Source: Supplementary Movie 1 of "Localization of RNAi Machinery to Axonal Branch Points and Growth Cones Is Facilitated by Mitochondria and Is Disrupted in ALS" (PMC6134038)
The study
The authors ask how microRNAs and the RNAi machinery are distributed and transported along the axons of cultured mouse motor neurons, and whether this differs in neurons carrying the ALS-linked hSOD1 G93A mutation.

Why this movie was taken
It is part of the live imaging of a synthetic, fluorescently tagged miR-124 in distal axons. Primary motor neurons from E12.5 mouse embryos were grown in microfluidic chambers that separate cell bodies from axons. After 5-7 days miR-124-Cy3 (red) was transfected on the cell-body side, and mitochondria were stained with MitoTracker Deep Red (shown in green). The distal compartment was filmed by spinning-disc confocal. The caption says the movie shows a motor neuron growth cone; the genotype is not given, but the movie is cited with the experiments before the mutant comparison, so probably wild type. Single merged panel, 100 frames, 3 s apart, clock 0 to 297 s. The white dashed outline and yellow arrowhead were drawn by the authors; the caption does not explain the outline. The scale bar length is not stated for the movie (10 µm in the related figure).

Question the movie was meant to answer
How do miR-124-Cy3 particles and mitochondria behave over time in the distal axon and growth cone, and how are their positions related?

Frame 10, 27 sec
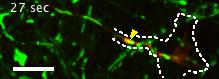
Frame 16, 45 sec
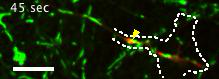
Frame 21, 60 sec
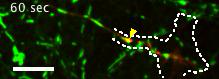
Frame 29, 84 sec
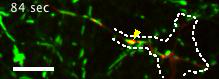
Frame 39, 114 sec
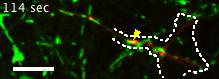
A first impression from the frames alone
The miR-124 cluster changes ends on one mitochondrion without lasting separation. Seen: the cluster lies at the proximal end around 45 s, the distal end at 51-60 s, overlaps around 114-126 s, lies distal from about 141 to 219 s, then mainly proximal from 237 s to the end. It occupies long-lasting positions at the ends and crosses quickly between them, most clearly during the fast retreat at 225-237 s. Inference: the contact can slide and may have preferred sites at the mitochondrial tips, as a bridging endosome or a tether that moves over the outer membrane would allow. Two separately driven cargoes confined in a thin neurite could look similar.

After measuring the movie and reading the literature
MiR-124 cluster shifts along, then leaves, a mitochondrion
In one pair in one motor neuron growth cone, a bright patch of labelled microRNA lay over a mitochondrion, most of it moved off for nearly a minute and came back, and both then retreated into the axon with the patch no longer on the far side.

The first reader saw a miR-124 cluster swap ends on one mitochondrion without leaving it for long. This is one pair in one movie. Its order does change, but the unbroken contact is not there, and the cause cannot be tested: there is no endosome marker, no simultaneous imaging, no perturbation, and no second movie with mitochondria.

I traced the axon through the growth-cone neck and compared red with green along it. Field drift is at most 0.3 pixel and the channels register to about one pixel. Until about 114 s the patch mainly overlaps the mitochondrion; its shifts of one or two pixels lie inside an organelle three to five pixels in half-length. Calling these the two ends overstates the data.

Between about 120 and 140 s the bright part moves distally. From about 138 to 186 s it lies 10-12 pixels from the mitochondrion's centre, past its end and across a dark gap. Red in the proximal half of the neck halves and then recovers, with the opposite change distally. A dim red signal stays on the mitochondrion, but bleed-through or the drawn arrow could supply it. The bright spot meanwhile lies on or beside other green, perhaps a crossing neurite, perhaps a second mitochondrion it touched. It returns to the distal end at 189-219 s, the one secure end position.

Both then run into the shaft. Within about 20 s the offset goes from six pixels distal to about three proximal. Two results weaken this as a change of ends. Offset correlates with velocity as a red-first channel delay would predict (r = -0.38), and once the pair slows at 246-264 s the offset is only 0 to -2 pixels. The larger proximal offset after 267 s coincides with another thin mitochondrion overlapping. Delay cannot explain the earlier separation, when the mitochondrion barely moved.

The simplest account is a cargo, probably acidic endosomes as in the paper's other movie, with reversible contacts to nearby mitochondria. Joint retreat suggests some coupling. A single sliding tether with preferred tips is not needed and is weakened by the departure.

The authors report colocalization, stops at mitochondria and a docking model, and caption this pair as stationary; I found no analysis of relative position. The nearest other work shows RNA-bearing late endosomes pausing on axonal mitochondria for over two minutes; lysosome-mitochondrion contacts in axons release after about 112 s on average. What is left is a single example of known reversible docking, and a caution that the paper's example of stationary colocalization includes a separation and a retreat.

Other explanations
1) Sliding contact with preferred mitochondrial ends: about 0.1. For: distal at 189-219 s, then quick change at 219-234 s. Against: the departure at 138-186 s, mostly overlap at 30-114 s and 249-264 s, and an uncertain late proximal state.
2) Transfer between two mitochondria (the second green structure), each a docking site: about 0.1. For: the spot lies on or beside that green. Against: the structure continues into what looks like a crossing neurite; the projection cannot settle it.
3) Brightness redistributed between two red bodies, one near each end: about 0.12. For: two red signals at frames 47-73. Against: the bright spot is followed continuously out and back; the dim one may be bleed-through or annotation.
4) Channel delay: about 0.05 as the full account, but a likely contributor to the retreat. Offset against velocity at frames 75-100 has r = -0.38 and slope -0.44 frame, as expected if red were taken earlier; red proximal during distal movement (frames 80-82) therefore does not exclude delay. It cannot give the distal offset and separation at near-zero velocity before 216 s. After the retreat the secure offset is only 0 to -2 px.
5) Rotation with a fixed contact: about 0.03; cannot give a 10-12 px separation.
A second mitochondrion overlapping at frame 90 undermines the late proximal phase under every account.

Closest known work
Nearest apart from the source: PMC6333918 (passages opened): RNA-bearing Rab7a late endosomes pause on axonal mitochondria, with contacts over 2 min. Same docking; differs in retinal axons, mRNA, and no end changes in the passages read.
PMC6134038 (source; passages and figures opened): same movie and docking idea; no analysis of relative position.
PMC7985376 (passages opened): lysosome-mitochondrion contacts in human axons last 112.5 ± 13.2 s on average and untether; no microRNA.
PMC9481926 (passages opened): Cox7c mRNA co-transported with mitochondria in mouse motor neuron axons; no reordering in the passages read.
PMC6890474 (title and abstract only): RNA granules hitchhike on lysosomes.
Left as new: one example of a miR-124 patch leaving and rejoining a growth-cone mitochondrion before retreating with it.

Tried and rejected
One-Gaussian red fits at frames 50-62 flicker between the two red signals and were not used there. A first two-component tracker lost the mitochondrion at frames 74-77 and was replaced by a red-guided fit. Outline and arrow contaminate the path; masking leaves gaps at frames 30-34. My earlier argument that frames 80-82 rule out channel delay was wrong: a red-first delay would look the same. The claim that a dim residue stays behind is downgraded, since bleed-through and the arrow tip were not separately tested. No dwell-time model was fitted (one pair). Genotype, scale and channel interval are unknown.

